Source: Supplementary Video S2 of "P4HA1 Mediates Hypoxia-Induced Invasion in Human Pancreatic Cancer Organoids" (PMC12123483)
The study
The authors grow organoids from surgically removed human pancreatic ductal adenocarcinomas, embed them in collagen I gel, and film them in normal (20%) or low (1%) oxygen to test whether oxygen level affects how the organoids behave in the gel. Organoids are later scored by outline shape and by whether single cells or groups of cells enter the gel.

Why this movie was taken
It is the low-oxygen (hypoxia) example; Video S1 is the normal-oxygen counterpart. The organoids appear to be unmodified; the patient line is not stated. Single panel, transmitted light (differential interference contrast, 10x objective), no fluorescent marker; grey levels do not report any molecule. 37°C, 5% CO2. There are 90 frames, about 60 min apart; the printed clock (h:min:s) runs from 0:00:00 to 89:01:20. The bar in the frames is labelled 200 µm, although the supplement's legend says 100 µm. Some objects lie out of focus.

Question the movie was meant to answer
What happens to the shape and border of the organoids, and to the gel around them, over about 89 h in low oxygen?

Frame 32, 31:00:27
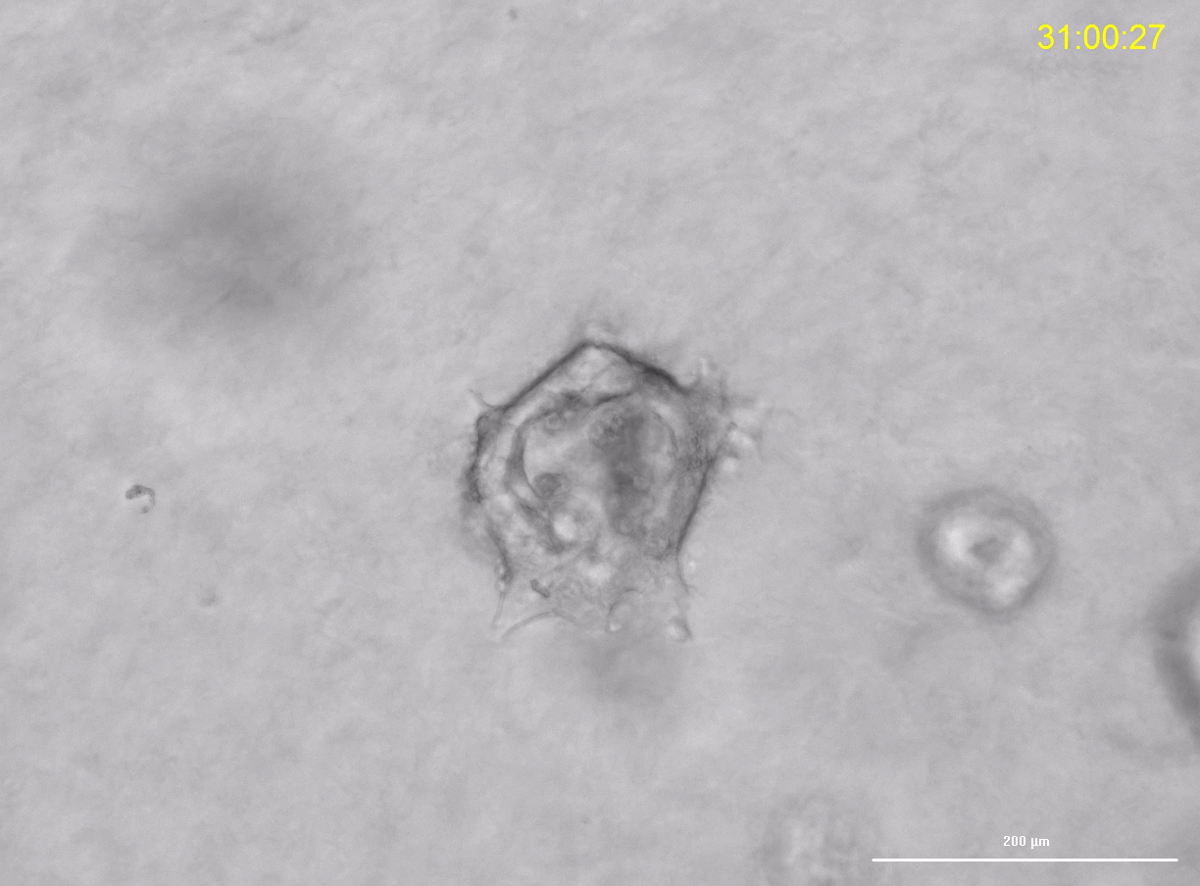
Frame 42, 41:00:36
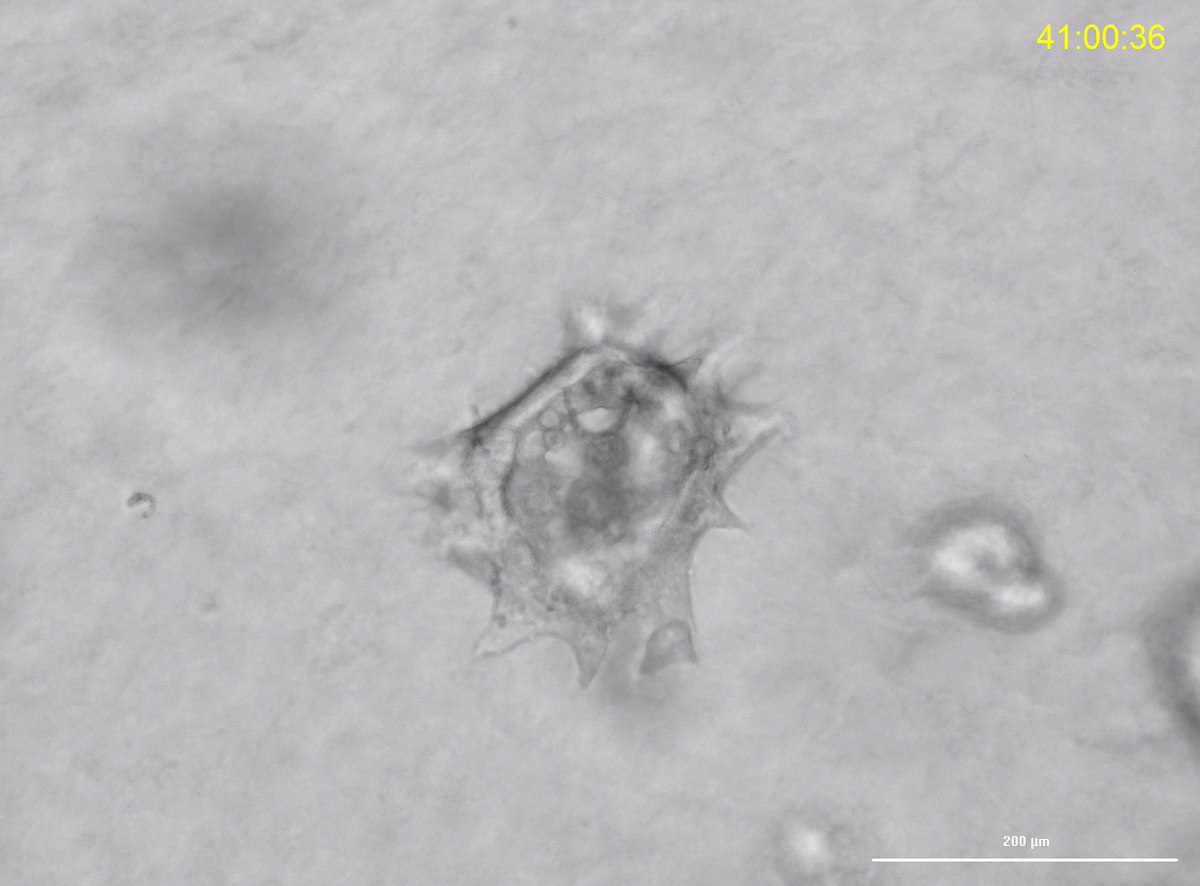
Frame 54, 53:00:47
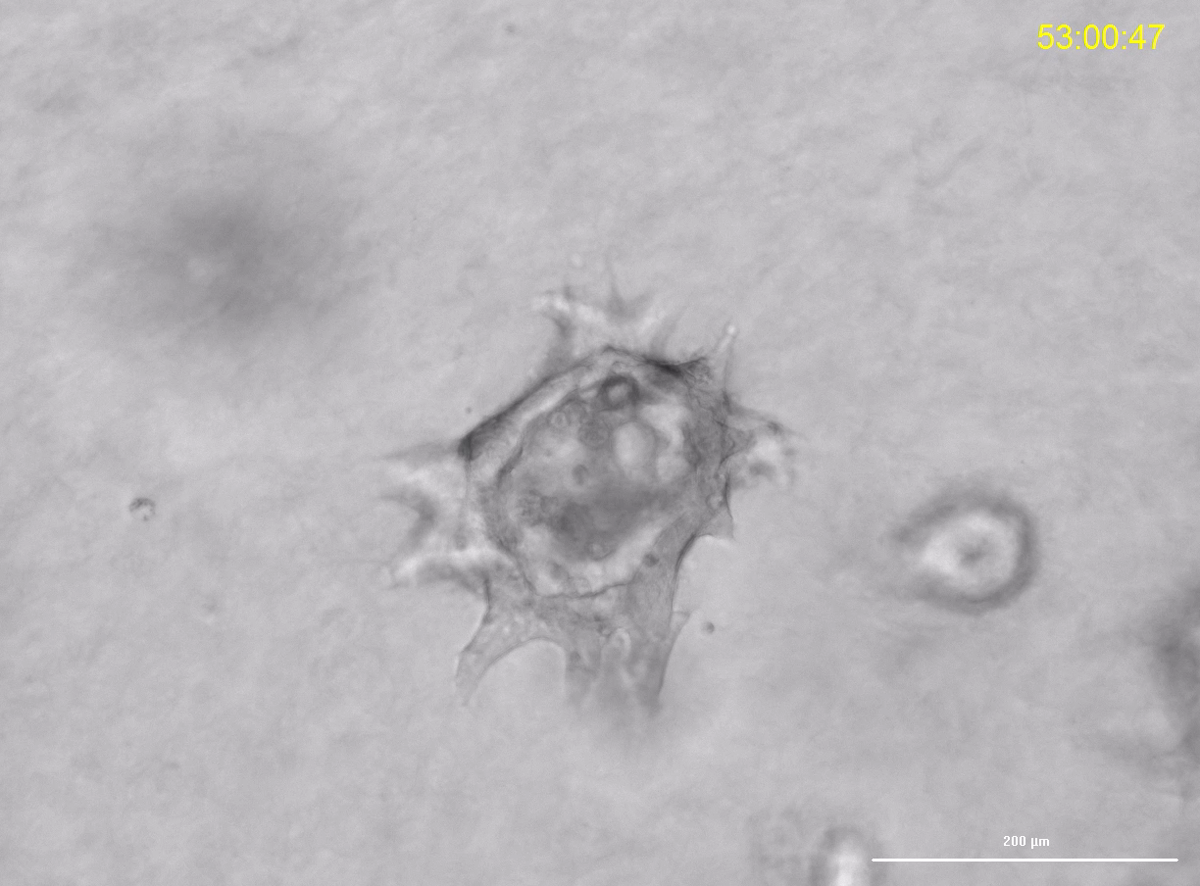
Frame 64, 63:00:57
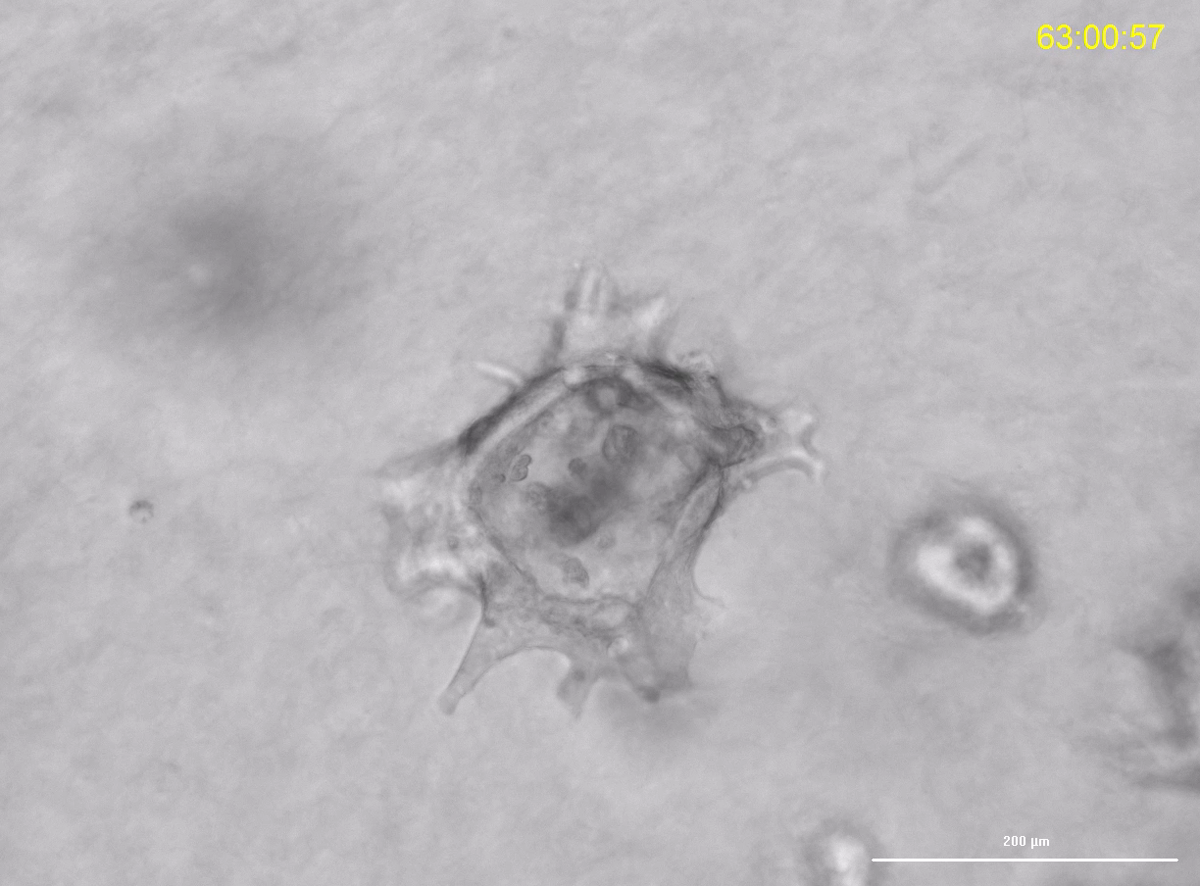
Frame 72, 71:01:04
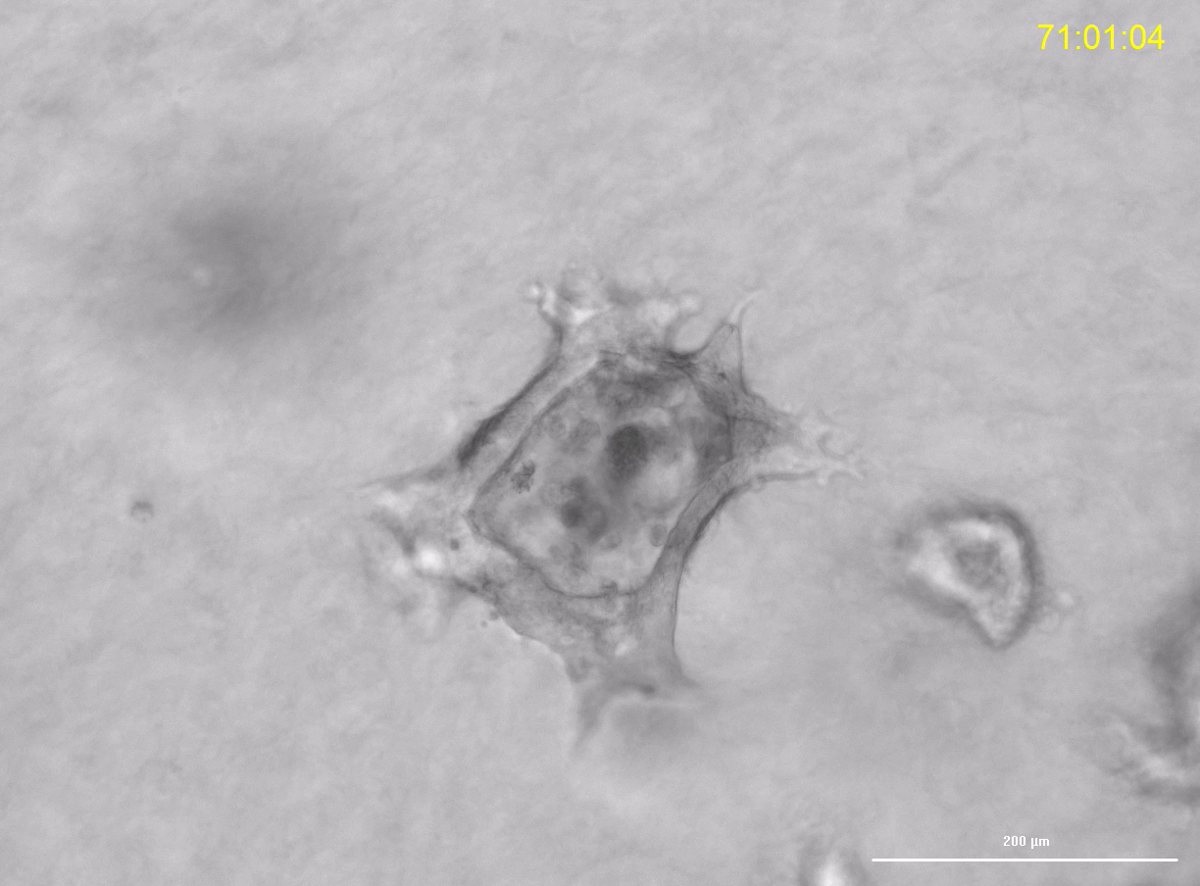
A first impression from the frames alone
Processes return to abandoned sites marked by bodies left in the gel. Seen: a retracting process leaves a round body near 23-25 h, and processes reach it again near 30 and 41 h. A withdrawn column leaves another body at 56 h, and cells reach it near 63 and 69 h. Known: cells can leave membrane remnants and can open tracks in collagen that ease later passage. Inference: the gel may retain a physical or adhesive memory that guides re-invasion, making reversible probing cumulative. Regrowth from the same corner of the wall in the same direction is the main alternative.

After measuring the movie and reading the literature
Retracting tumour processes shed bodies; guidance unproven
Processes pushed out by a pancreatic tumour organoid sometimes leave a round body in the gel when they pull back, and both bodies followed were reached again, but so were 15 of 21 vacated tracks without a body, so the movie does not show that the bodies or the gel guide the return.

The tests that would decide the reader's idea, a collagen image, removal of the bodies, and return rates over many organoids, cannot be run on these movies. The claim that can be kept is small: in one organoid, two of two followed bodies shed at retracting tips were reached again, as were 15 of 21 vacated tracks without a body.

What happens. Corners on the lower wall send processes into the collagen and pull them back over hours. A thin process ends at one site in frames 19-21; at frame 22 a round body about 12-13 µm wide lies there, and the process then lets go. Later a column with blebs at its tip withdraws between frames 56 and 57, leaving a 10 µm dark body where one bleb was. A process is back at the first body at frame 31. The front reaches the second at frame 64, backs off, and is back at frame 69. The claimed 41 h return to the first body is not a separate visit, since a lobe covers it from about frame 34.

Do bodies matter? Across 18 analysis settings, unmarked tracks were re-covered in 50-82% of cases, while marked tracks numbered only zero to three per setting, all re-covered. That is too few to show or exclude an extra effect.

Does the gel remember? Vacated ground was re-covered more than never-entered ground within 15 µm at the same wall distance (0.73 against 0.46; 13 of 22 tracks higher, one lower), and in the same direction in every setting. This fits a changed gel, but also persistent corners, and once-entered ground is by selection within reach. The left side showed no preference.

Another organoid. In S3, also in low oxygen, a tip detaches at frame 34, and the same corner regrows in another direction and sheds again at frame 50. The first body was met by a process tip at frames 111-114, about 38 h later; the second vanished from view at frame 91 as the wall came alongside; a third was not reached while visible. This corrects my first view that none was revisited. S1, S4 and S8 were only sampled.

Literature. The passages and figures read in the source paper report neither shedding nor return. Back-and-forth growth with a collagen cage that keeps its shape is known in mammary organoids.

Verdict. Shedding and re-entry are seen; their cause is untested. Persistent corners that shed blebs are the likeliest account, with gel change a serious alternative and body guidance unlikely.

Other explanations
1. Collagen opened, aligned or plastically deformed by the first process eases re-entry; the body is a bystander: about 27%. For: preference for exact vacated ground over adjacent ground; collagen cages that keep shape are published in another organoid; the source shows more hydroxyproline around invasive organoids. Against: corner persistence predicts the same; no preference on the left side; the S3 corner first regrew off its old line.
2. The body itself is an adhesive or chemical cue: about 7%. For: 2/2 reached in S2; the front stops at B in frames 69-72 and B shifts 6-10 px on contact at frame 64; an S3 process tip met its body. Against: 15/21 unmarked tracks return; only 1/3 S3 bodies clearly reached and that 38 h later; A was displaced and broke up beside the lobe in frames 47-50, with no lasting anchoring.
3. Drifting debris or out-of-plane overlap: about 1% for body origin, since bodies appear at a tip within one frame; overlap remains possible for any single contact (one focal plane).
Body identity is inferred: at 10-13 µm, a large bleb or apoptotic fragment is likelier than a migrasome (established knowledge on size); a dying whole cell is not excluded.

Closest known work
PMC8115695 (opened) is the nearest: human mammary organoid branches in collagen I grow by back-and-forth motion and plastically deform collagen into a stable cage that guides further elongation and survives removal of cells. Same: cyclic organoid growth in collagen, and a matrix that keeps a record. Differs: mammary tissue, collagen imaged, perturbed with drugs and cuts; the passages read describe no shed bodies. Left as new here: only the description of tip-shed bodies and re-entry in PDAC organoids.
Abstract openings only, not opened: PMC8257581 (long-lived spatial memory in migrating cells); PMC10431708 (fibroblast membrane tracks that cancer cells adhere to, called spatial memory); PMC10903482 (oscillating migration in mammary organoids); PMC7617726 and PMC11473597 (migrasomes on retraction fibres).

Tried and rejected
First segmentation overran process edges and was replaced. Debris origin rejected: bodies appear at tips within one frame. '41 h return' to A rejected as a separate visit. My own first conclusion that no S3 body was revisited (0 of 3) was WRONG: closer viewing shows a process ending at the first body in frames 111-114. The mask readout at body sites is not used as contact evidence because the mask can merge with the body. The adjacent-ground control was added to separate corner persistence from gel memory; it favours exact vacated ground but cannot decide. Not possible: collagen imaging, remnant ablation, protease inhibition, many organoids.

